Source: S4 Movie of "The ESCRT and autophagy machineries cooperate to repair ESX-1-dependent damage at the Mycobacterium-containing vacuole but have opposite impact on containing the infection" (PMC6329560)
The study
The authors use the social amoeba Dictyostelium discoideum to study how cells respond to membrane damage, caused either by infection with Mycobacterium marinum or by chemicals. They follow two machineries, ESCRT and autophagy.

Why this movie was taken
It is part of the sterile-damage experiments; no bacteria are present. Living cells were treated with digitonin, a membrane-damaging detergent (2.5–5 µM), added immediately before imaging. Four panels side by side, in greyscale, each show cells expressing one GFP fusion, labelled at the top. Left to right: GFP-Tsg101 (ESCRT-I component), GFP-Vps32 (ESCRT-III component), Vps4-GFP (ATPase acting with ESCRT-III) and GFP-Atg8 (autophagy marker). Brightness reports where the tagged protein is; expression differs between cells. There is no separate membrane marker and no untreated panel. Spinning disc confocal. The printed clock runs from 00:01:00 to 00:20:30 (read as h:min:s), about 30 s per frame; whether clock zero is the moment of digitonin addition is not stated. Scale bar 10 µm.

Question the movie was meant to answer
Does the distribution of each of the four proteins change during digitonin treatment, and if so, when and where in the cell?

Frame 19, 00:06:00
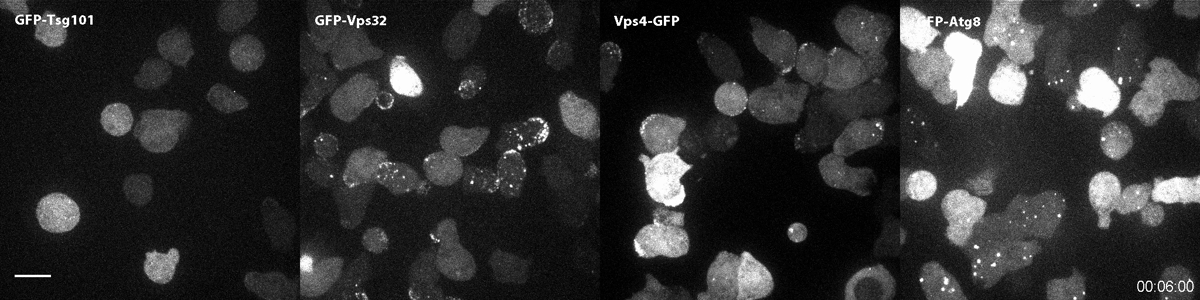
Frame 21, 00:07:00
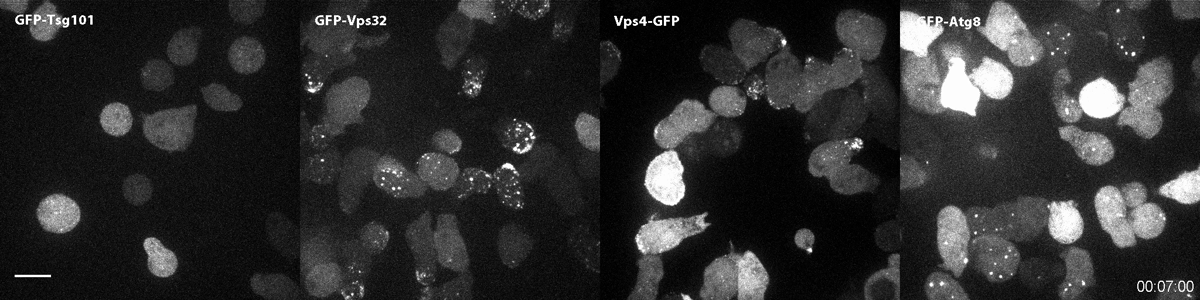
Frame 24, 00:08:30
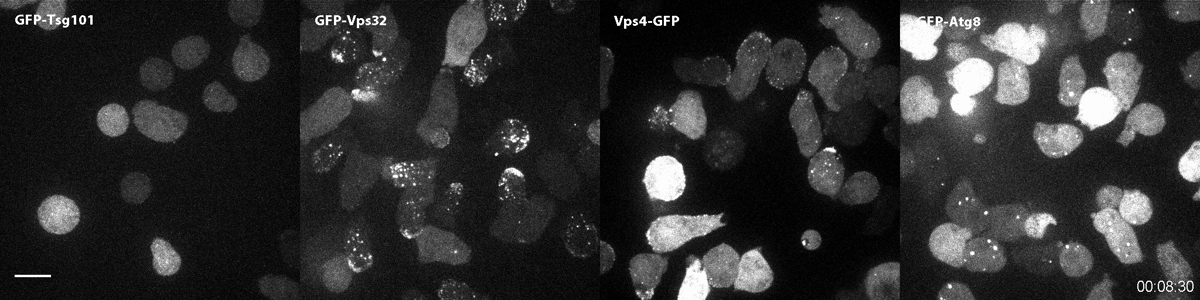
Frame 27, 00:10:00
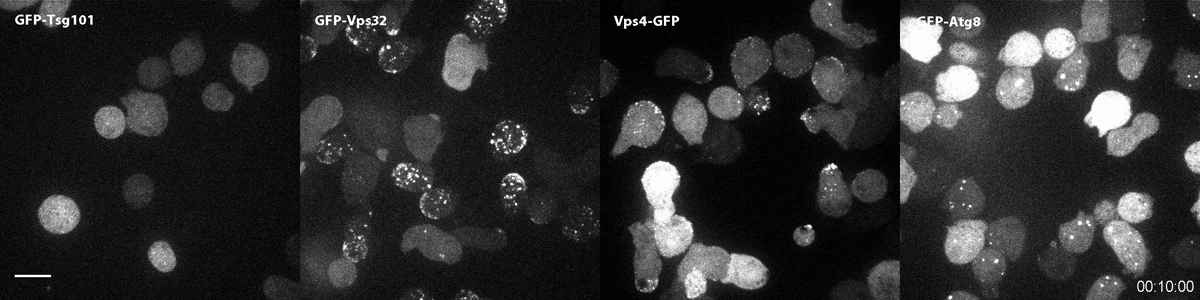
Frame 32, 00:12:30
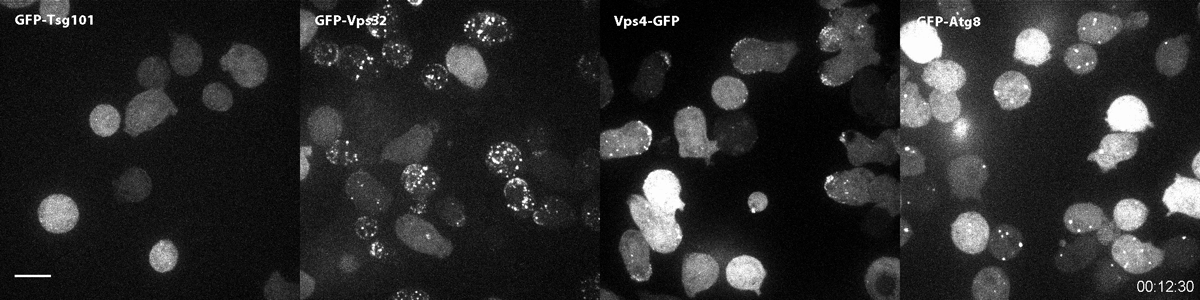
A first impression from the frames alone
Vps32 sites appear to move from the cell edge to the cell interior over a few minutes. Seen: the first Vps32 dots (2:30-6:00) mostly outline cells. From about 6:30 the same and similar cells carry coarse bright puncta spread across the cell disc, and this pattern lasts to 20:30. Inference: surface repair sites may be taken up and held on endosomes, or digitonin carried in by endocytosis may damage endolysosomes in a second wave, so the late puncta would not be plasma-membrane repair. The simpler alternative is that rounding or lifting cells present their top or bottom surface to the section.

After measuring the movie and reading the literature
Repair protein spots spread from edge to interior
After detergent treatment, spots of a membrane-repair protein first mark mainly the edge of amoebae and minutes later are spread across the cell, a two-stage pattern the authors themselves describe and attribute to detergent reaching internal membranes.

What is missing comes first: no endosome marker, surface dye or z-resolved view accompanies digitonin in the movies or figures opened, so whether the late Vps32 spots are truly internal cannot be tested here, and no spot was tracked inward.

What is seen is clear. In digitonin, dots and crescents of this ESCRT-III protein first appear mostly along cell outlines, and from about frames 19-20 coarser, brighter spots lie across the cells to the end. At frame 40 about 13 of 21 cells, counted by eye, are punctate.

I measured the share of spots in the outer half of each outlined cell. Two early cells gave 62%; three late cells pooled gave 42%. Two cells could be followed through time. In cell A, the one that rounds up, the share fell from 55% to 42% with unchanged outline area, at all thresholds and outline sizes. In cell B it fell from 62% to 43%, then rose to 52%; early versus late was weaker, two of six settings exceeded p = 0.05, and the outline shrank. So the shift is present in 2 of 2 followed cells but clear in one. Simulated spots gave 64% for a projected surface and 32% for a filled volume; LLOMe cells gave 26-38%. Late digitonin cells lie between, which suggests a mixture.

The best explanation, about 60%, is new recruitment to damaged internal membranes alongside persistent surface sites. It rests on the inward shift and on analogy with LLOMe and GPN, where Vps32 spots stay with labelled endosomes. A surface pattern seen through rounding or projection remains a serious rival, about 25%: the paper's plots use maximum projections. Uptake of surface sites is less likely; Annexin V-marked damage is shed outward and the authors conclude extrusion. The other digitonin movie, with one followed cell, shows no interior phase, so the pattern does not repeat there.

None of this is new. The paper says of this movie that plasma-membrane structures come first and that foci then appear throughout the cytoplasm, suggesting progressive disruption of endomembranes. Fig 4A shows both phases with differently coloured arrowheads, and S3B Fig shows an edge cap with scattered foci. The nearest separate study opened, on laser wounds in Dictyostelium, describes a membrane plug that appears not to be endocytosed. What I add is a radial measurement in five cells, two of them followed; it supports the authors' description without proving their mechanism.

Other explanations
1. Top or bottom plasma membrane seen by rounding, lifting or projection: about 25%. For: Fig 4C quantifies maximum projections, z-stacks were general practice, early values resemble a projected shell (0.62 versus 0.64), and cell B's outline shrinks as it rounds. Against: cell A's outline does not shrink and its outer share falls to 0.42, which a uniform shell would not give. Patchy surface sites or a flattened base remain possible.

2. Surface sites taken up as such: about 10%. For: crescents fade or break up while interior spots increase. Against: spots cannot be followed at 30 s and this density; Annexin V structures are released outward leaving a Vps32 scar, and the authors conclude extrusion, not internalisation.

3. Focus, display, bleaching or duplicated frames: under 5%. No repeats, no focus loss in this panel, spot contrast rises.

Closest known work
Nearest: PMC6329560, the source (opened). Same movie, same observation, same second-wave explanation; left as new is only a radial measurement in a few cells.
PMC7226253 (opened): laser wounds in Dictyostelium recruit PefA and Vps4; the membrane plug appears not to be endocytosed. No detergent or interior wave in the passages read.
PMC10181826 (opened): GFP-Vps32 on endolysosomes after LLOMe or hypertonic shock; no digitonin in the passages returned.
PMC6150531 (opened): ALG-2 and digitonin survival in HeLa cells; no such localisation in the passages read.
PMC5964096: search entry only, annexin C1 at laser wounds.

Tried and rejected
Automatic watershed segmentation kept few Vps32 cells, merged touching ones and counted noise as spots in Tsg101; rejected. Replaced by hand ellipses, slightly generous, repeated at 94% size and three thresholds. Cell B was followed to frame 48 as an added test; it supports the shift only weakly. Single-spot tracking was not attempted. D is seen only early, E only late, and C from frame 27 only, so only A and B give within-cell comparisons; A was not scored before frame 20. Seven searches gave no separate report of an edge-then-interior Vps32 response to digitonin.

